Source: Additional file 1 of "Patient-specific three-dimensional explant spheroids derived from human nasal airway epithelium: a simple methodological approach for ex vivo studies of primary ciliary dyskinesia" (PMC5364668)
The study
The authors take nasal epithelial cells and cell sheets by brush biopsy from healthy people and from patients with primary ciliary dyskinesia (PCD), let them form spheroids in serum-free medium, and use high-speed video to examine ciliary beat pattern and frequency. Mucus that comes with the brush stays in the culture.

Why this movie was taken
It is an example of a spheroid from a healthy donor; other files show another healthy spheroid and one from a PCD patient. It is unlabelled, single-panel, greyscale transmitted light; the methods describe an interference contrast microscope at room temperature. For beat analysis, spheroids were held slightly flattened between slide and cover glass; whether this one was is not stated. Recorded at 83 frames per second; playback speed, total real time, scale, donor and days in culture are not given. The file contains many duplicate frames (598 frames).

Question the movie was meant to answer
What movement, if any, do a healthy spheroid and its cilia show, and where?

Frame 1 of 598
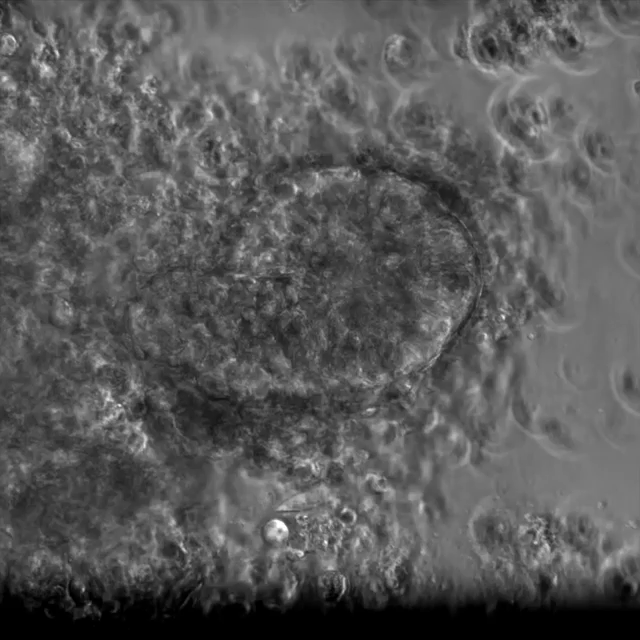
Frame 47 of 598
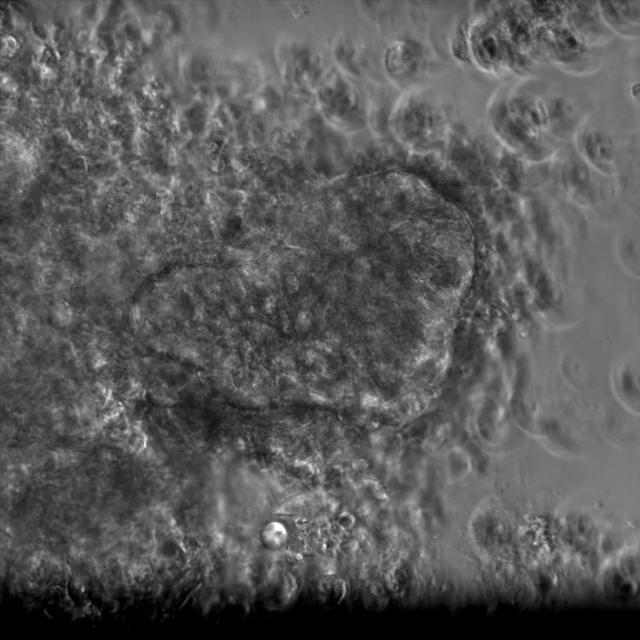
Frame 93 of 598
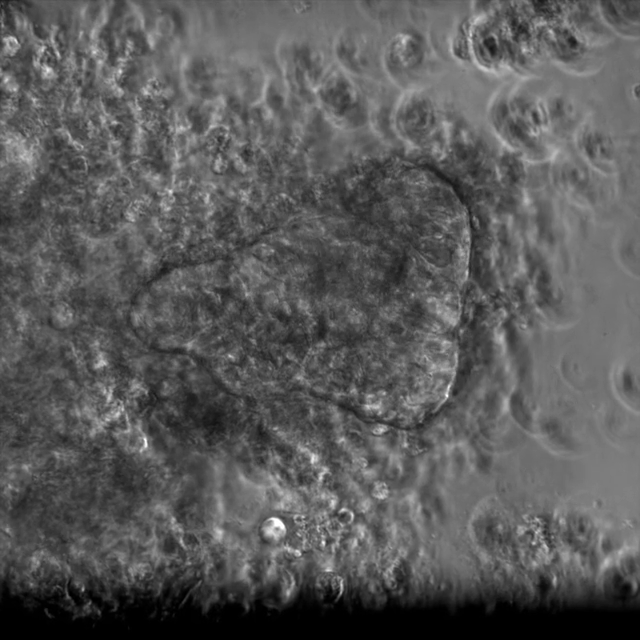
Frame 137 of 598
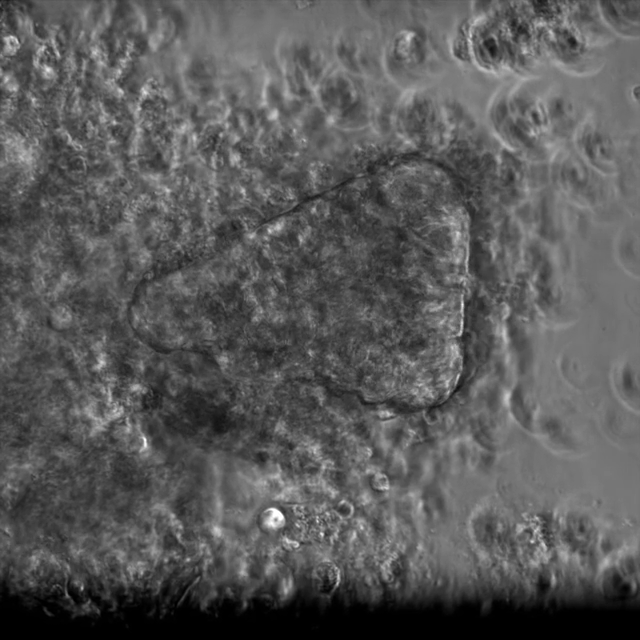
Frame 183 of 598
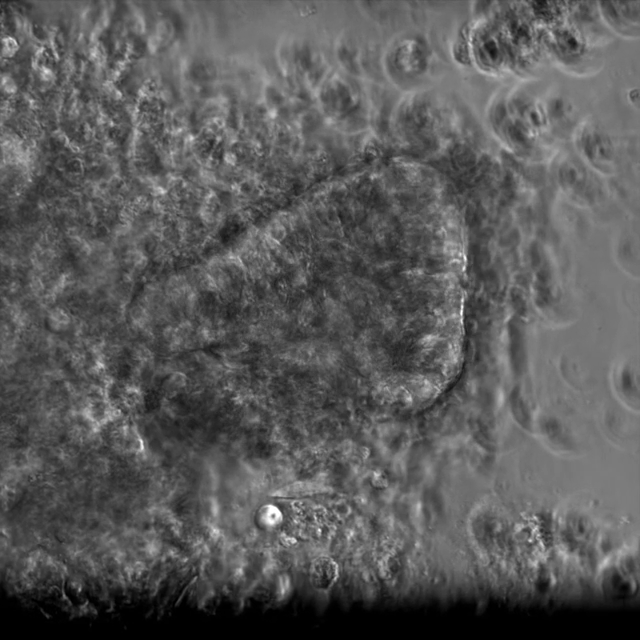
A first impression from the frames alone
The bright cell moves to and from the spheroid twice per turn but along the long axis only once, nearly closing its path. Seen: the cell is nearest around 160-171 and 470 and farthest near the start, around 290-324 and near the end; the excursion near 305 is larger than those at either end. Its motion parallel to the long axis is slower: it shifts toward the narrow-end side until about 375-409, then returns almost to its starting place by 597. The notes treated this as one sway of about 3.6 s. Inference: with the proposed 600-frame turn, the to-and-fro motion is a twice-per-turn response to an uneven body and the axial motion is a once-per-turn wobble. That would tie the sway to the roll, and the near-closed path suggests elastic material rather than steady ciliary flow at this spot.

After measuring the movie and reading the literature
Rolling spheroid appears to rock its surroundings
In one movie, a cell beside a rolling clump of nasal cells moves in and out about twice and sideways once in slightly less than one turn, probably because the clump is uneven and pushes the material around it.

One movie, less than one turn, was available, and nothing in it tests elasticity directly. Within those limits, the motion the first reader described is real. The bright cell below the spheroid comes nearest at about frames 170 and 470 and is farthest at about 49 and 316; along the long axis it shifts nearly 12 px toward the narrow end and returns to within 3 px. The first far point is at frame 49, not at the start. The surrounding cell field does the same: 31 of 32 patches show the pattern and all 32 share the cell's in-out phase. It is local. Only 127 of 250 patches outside the spheroid show it, and far-right clumps hardly move, which excludes stage drift.

Is the sway tied to the roll? Edge images mirrored up-down match best 324-336 frames apart, with no such peak for other mirrors; 10 of 12 early frames listed have partners at lags of 304-364. A turn is thus probably near 650 frames, longer than the movie and somewhat longer than proposed. At one rim site the lower edge moves with the cell (correlation 0.71-0.91), leading by 10-20 frames. An earlier rim tracker failed at three of five columns. An uneven rim pushing the field below is therefore the likeliest cause, but this is a correlation.

Several measurements go against a neat roll-locked account. In-out motion fits 520-540 frames and axial motion 630-670, and the in-out fit worsens as the base approaches the measured turn. If a symmetric flattened body turned on a fixed axis, material above should move opposite to material below. Outside the upper rim 0 of 32 patches do; all are about a quarter cycle off. The axial excursion happened once in less than a turn, so it could equally be drift that reversed.

Near-closure does not show elastic material. The cell ends 4.1 px from its start and 23 of 32 field patches close to within a fifth of their range, but only 2 of 40 do at upper left and 0 of 36 at lower left. Viscous material pushed in and out would also nearly return (inference).

The paper already reports that healthy spheroids spin, usually surrounded by mucus, and cites this movie. Its two figures do not show the rotation, and its two other movies do not rotate. A 2022 paper on rotating airway organoids could not be opened. What remains new is a modest mechanical detail of one rotating spheroid.

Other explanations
1. Push from an uneven body whose axis also shifts, or ciliary traction that varies round the body: about 25%. For: the quarter-cycle phase difference between sides. Against: the local rim match. Not separated by this movie.
2. Elastic recoil rather than viscous return (first reader's added claim): cannot tell, about 40%. For: the cell stays in focus and nearly returns. Against: viscous fluid pushed by a non-round body would also nearly return; upper-left patches end a median 11.7 px and left-lower 8.9 px from where they began, and only 2 of 40 and 0 of 36 close to within a fifth of their range, against 23 of 32 below.
3. Slow axial drift that reversed, instead of a once-per-turn wobble: about 45%; one excursion in under a turn cannot separate them.
4. Stage or focus drift: rejected by nearly still far-right clumps.
5. The cell's own motility: under 5%; neighbours share the path.
6. One turn per about 300 frames, so one sway per turn: about 10%; same-view match at lag 300 is at baseline, 0.105, while mirror match rises. Same-view matching never succeeded at any long lag, so it has no positive control.

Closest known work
PMC5364668 (source, opened) is the nearest opened paper: same spheroid, spin and surrounding mucus. Left as new: only the local, shape-linked sway of neighbouring cells and the estimate of about 650 frames per turn.
PMC9356180 (Wijesekara 2022, 'Engineering rotating apical-out airway organoid for assessing respiratory cilia motility'): found in the reference list of PMC13507971 (opened by keyword); could NOT be opened, so overlap is unchecked.
PMC9060506 (opened by keyword): elastic mucus strands recoil abruptly in cystic fibrosis pig airways; shares elastic mucus, not a rolling body.
PMC9089294, PMC10762242 (opened by keyword) and PMC8647008, PMC11714201: airway organoids; no match describing this sway.
PMC5799192 (abstract only): mucus swirls on flat cultures.

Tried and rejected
Opposite-side bulging: suggested by a few patches near the upper rim, rejected by counting (0 of 32 outside the rim). Fine-texture recurrence rose at the last frames but vanished in an interior-only test. Patch alignment of late and early interiors was inconsistent. The first mirror test with fine texture was flat; dark-edge maps with small tilts gave the peak. A mirror control below the spheroid rises steadily with no peak near 330. Loose rim tracking failed at 3 of 5 columns. No near-identical consecutive frames among decoded frames, so the real time scale is uncertain and no seconds are quoted.

